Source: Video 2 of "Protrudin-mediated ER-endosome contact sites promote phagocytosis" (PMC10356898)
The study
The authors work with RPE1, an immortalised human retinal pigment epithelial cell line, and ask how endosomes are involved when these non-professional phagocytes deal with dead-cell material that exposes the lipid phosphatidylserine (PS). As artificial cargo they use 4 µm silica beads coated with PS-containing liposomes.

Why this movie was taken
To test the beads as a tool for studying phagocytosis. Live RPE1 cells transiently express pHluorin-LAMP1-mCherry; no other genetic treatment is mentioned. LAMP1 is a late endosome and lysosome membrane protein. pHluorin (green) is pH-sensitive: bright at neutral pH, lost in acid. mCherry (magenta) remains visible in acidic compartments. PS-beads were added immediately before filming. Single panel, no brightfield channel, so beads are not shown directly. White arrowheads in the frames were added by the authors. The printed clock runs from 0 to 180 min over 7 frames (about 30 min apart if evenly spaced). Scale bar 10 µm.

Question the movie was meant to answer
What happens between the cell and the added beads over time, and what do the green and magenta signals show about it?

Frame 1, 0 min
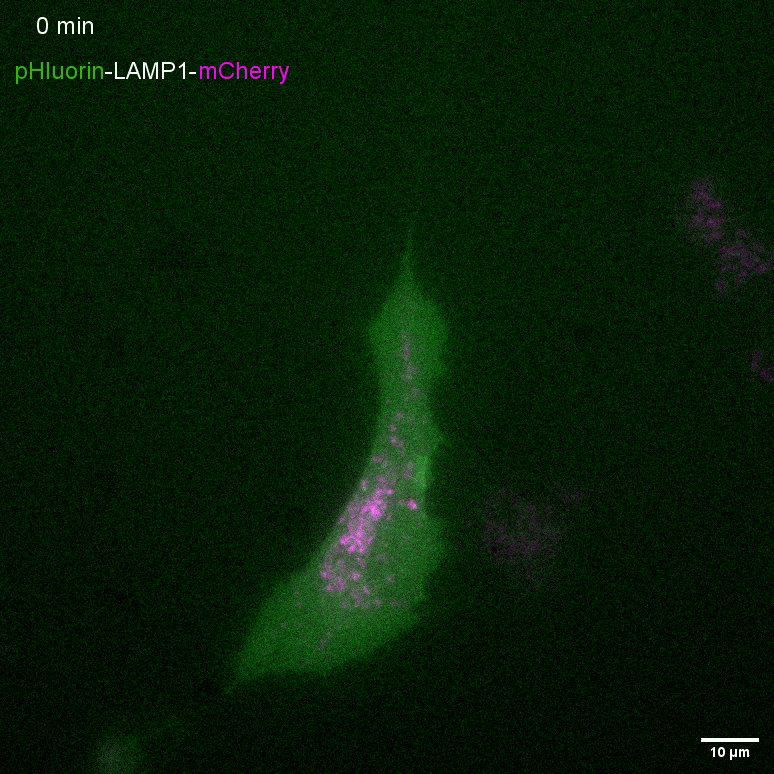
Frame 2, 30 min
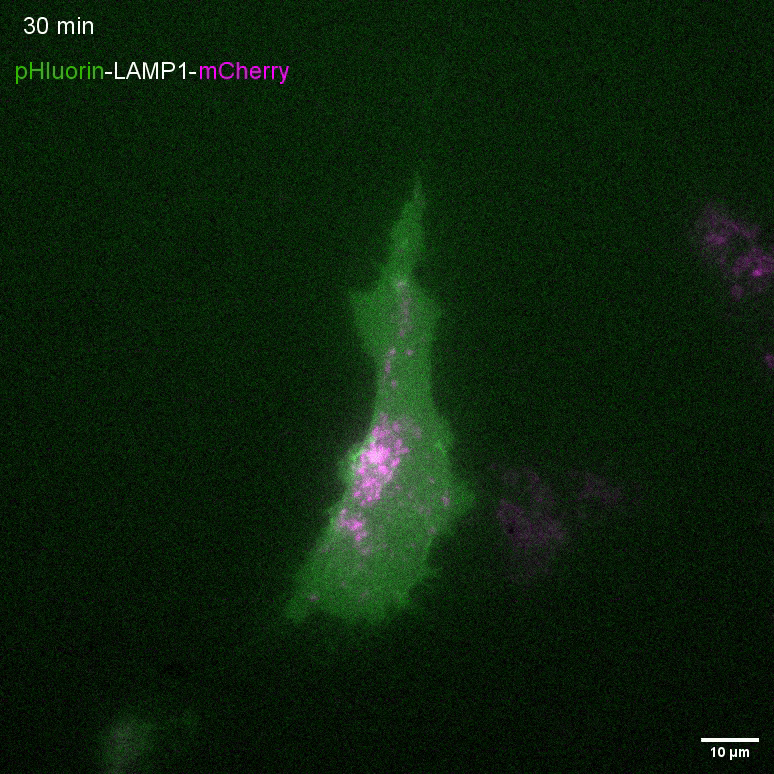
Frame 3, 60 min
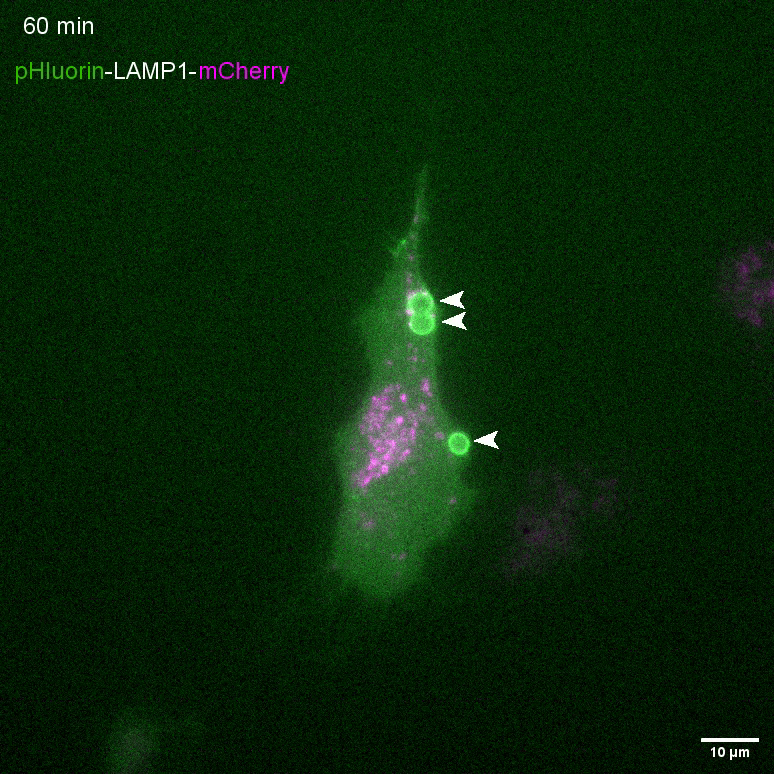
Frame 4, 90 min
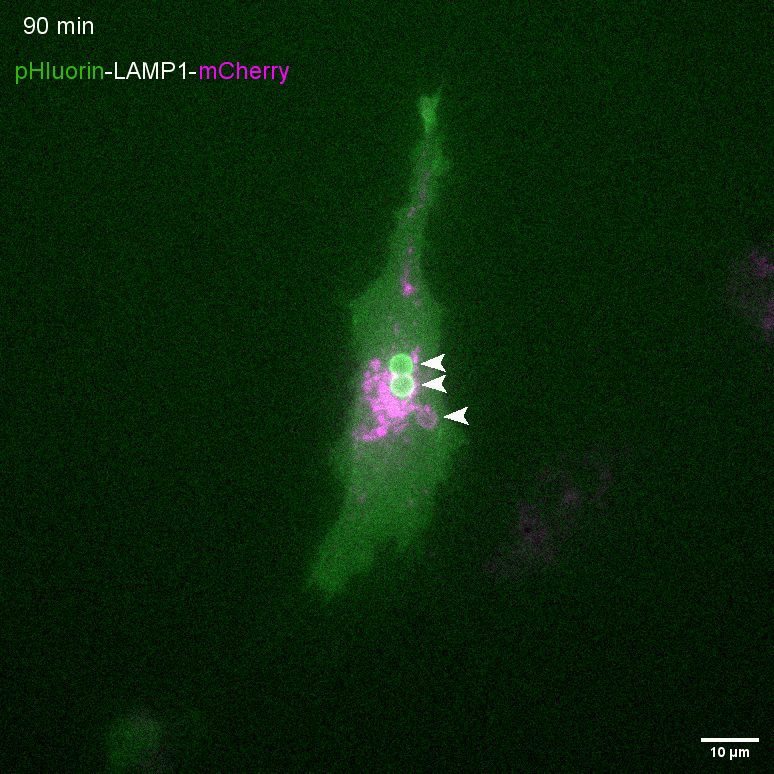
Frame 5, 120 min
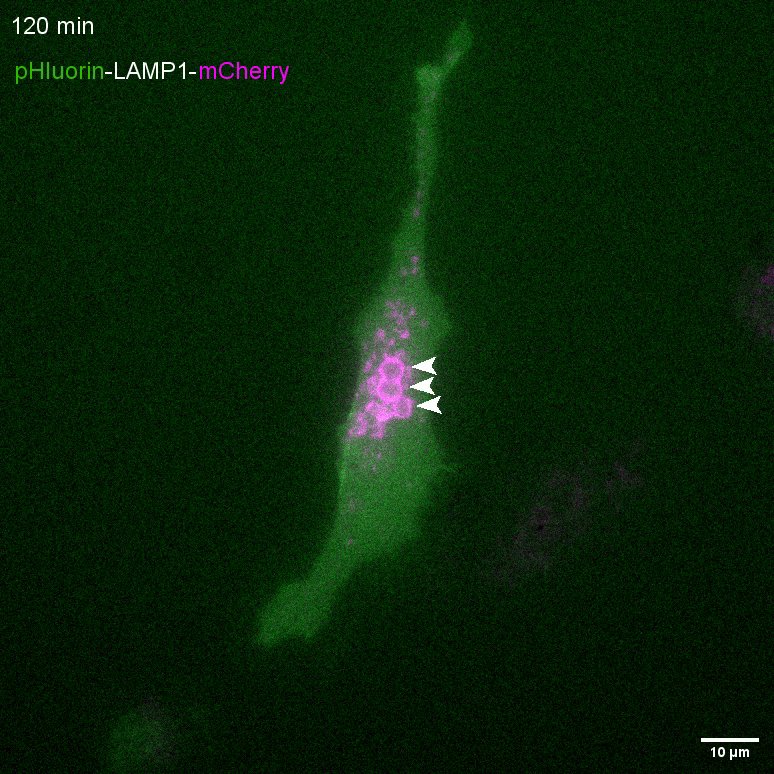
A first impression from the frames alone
LAMP1 surrounds the beads before they acidify, at a level well above the diffuse cell signal. Seen: the first visible bead rings are already strongly pHluorin-positive, far brighter than the diffuse cell signal, with only a faint mCherry outline. The flank bead shows this while still about a cluster-width away from the main mCherry-positive vesicle pool. Known: LAMP1 is usually treated as a late marker acquired after acidification. Lysosome or late-endosome exocytosis can supply membrane at phagocytic cups in other systems. Inference: the wrapping membrane may receive LAMP1 focally from late endosomes or lysosomes, which would expose pHluorin to neutral fluid. Edge-on plasma membrane carrying overexpressed LAMP1, or double membrane at a cup, could explain part of the brightness.

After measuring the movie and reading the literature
Bead wrappings carry lysosome protein before turning acidic
In one human retinal pigment cell, the membrane around three of three swallowed beads already carries the lysosome protein LAMP1 while still at near-neutral pH, but its brightness is about what ordinary cell-surface membrane wrapped around a bead would give, so delivery by lysosomes is not shown.

What this movie cannot do comes first. It has no generic membrane marker, frames are 30 min apart, one optical section is shown, and it follows one cell with three beads. The source of LAMP1 on the beads is therefore untested.

What is seen is solid. At 60 min 3 of 3 beads are ringed in pHluorin green, and 2 of 3 still are at 90 min. The rings stand 94-127 grey levels above their surroundings; the same measurement at beadless lamella positions never exceeds 18. Green then vanishes from all three, while magenta outlines persist. In this cell, LAMP1 is on the wrapping membrane before it acidifies. The magenta evidence at 60 min is weaker: excess is 41-77, but the beadless magenta null in that frame reaches 70 where puncta intrude. On the one bead that can be followed, magenta does not fall when green is lost; the raw ring in fact rises from 91 to 137 over a rising background, so I do not claim equal amounts.

Does the brightness mean lysosomal delivery? The overexpressed construct coats the whole surface, and beadless folds reach a local excess of 64. I first simulated a thin optical section, but it predicted too dim a bead centre. I therefore fitted a uniform shell to the profiles. Green density came to 1.1-1.5 of one surface layer on the flank bead and 0.8-1.1 on the lower bead; magenta on the flank bead was about 1 or below. The upper bead was not constrained. The fits favour more axial blur than expected, at the edge of the tested range, and haze could inflate the reference. So plain surface membrane is sufficient on two beads, although modest enrichment is not excluded.

Measurements on the other side remain. Bright magenta puncta touch the upper bead at 60 min, and in Video 1 VAMP7 rises around a bead from 128 to 216 without a rise in the cytoplasm. The paper shows LAMP1 in actin cups (Fig. 2C, Supp. Fig. 3B) and needs SYT7 for cups. These support delivery in this cell line, not in this event.

The finding is in the source paper. Supplementary Fig. 5A is the same cell with channels split and brightfield, and the legend calls new phagosomes pHluorin-positive because neutral. Fig. 8 gives the fusion model. Early Lamp1 on forming phagosomes is also known in macrophages, while another epithelial system put lysosomal fusion after acidification. Only the ring-to-surface estimate is new, and it does not show enrichment. I score it low.

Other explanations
1. Mixture, about 30%: surface membrane plus late-endosome/lysosome membrane fused at the cup or just after closure, without raising density clearly above surface. For: paper's LAMP1 in cups (Fig. 2C, Supp. Fig. 3B), SYT7 requirement, VAMP7 rise, puncta touching the upper bead. Against: no fusion seen in this movie.
2. Focal late-endosome/lysosome exocytosis as dominant source with true enrichment, about 10%. For: green/surface slightly above 1 on the flank bead (1.1-1.5); upper-bead fits up to 3-4.6. Against: lower bead about 1, magenta on flank bead about 1 or below.
3. Bead autofluorescence, refraction or bleed-through as sole cause, under 3%. Against: green vanishes while the same beads persist in brightfield. Refraction could still distort ring brightness.
Remainder: unmodelled optics or double membrane at an open cup, which would also mimic enrichment.

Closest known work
PMC10356898 (source, opened in passages and figures): same rings in the same cell, called neutral newly formed phagosomes, and focal LELy fusion as thesis. Left over: only a ring-to-surface estimate from 3 beads, and it does not show enrichment.
PMC6978423 (opened in passages): Lamp1 with SytVII, TRPML1, BK at forming phagosomes within 4 min on 4.5 µm IgG beads in RAW264.7; early LAMP1 is the same, cell type, opsonin and lack of a pH readout differ.
PMC2699028 (opened in passages): epithelial cells acidify InlA beads in 3-4 min, fusion with endosomes/lysosomes 74-120 min; ordering differs, but with an endosomal/lysosomal dye, not LAMP1.
PMC439782 (opened, a check, only references returned; abstract): most exocytosing lysosomes in wild-type fibroblasts did not let membrane proteins diffuse into the surface.
PMC3972680, PMC12377716: abstracts only.

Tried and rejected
First report's claim that flank-bead LAMP1 amount is unchanged across acidification: withdrawn, raw ring rises 91 to 137 and intervals are wide. The a check density for the flank bead at 90 min (1.3-2.3) is unusable because the reference box is partly off the cell in that frame (green 36 against 63). Thin-section simulation: with the flat membranes 0-2 µm apart it spans 0.9-8.7x, and its 4 µm cases run to 6x and far above; it predicted too dim a bead centre, so replaced by fits to the profiles. Autofluorescence as sole cause and noise: rejected. Magenta rise from 60 to 120 min: confounded by the lysosome cluster. First ring script failed.

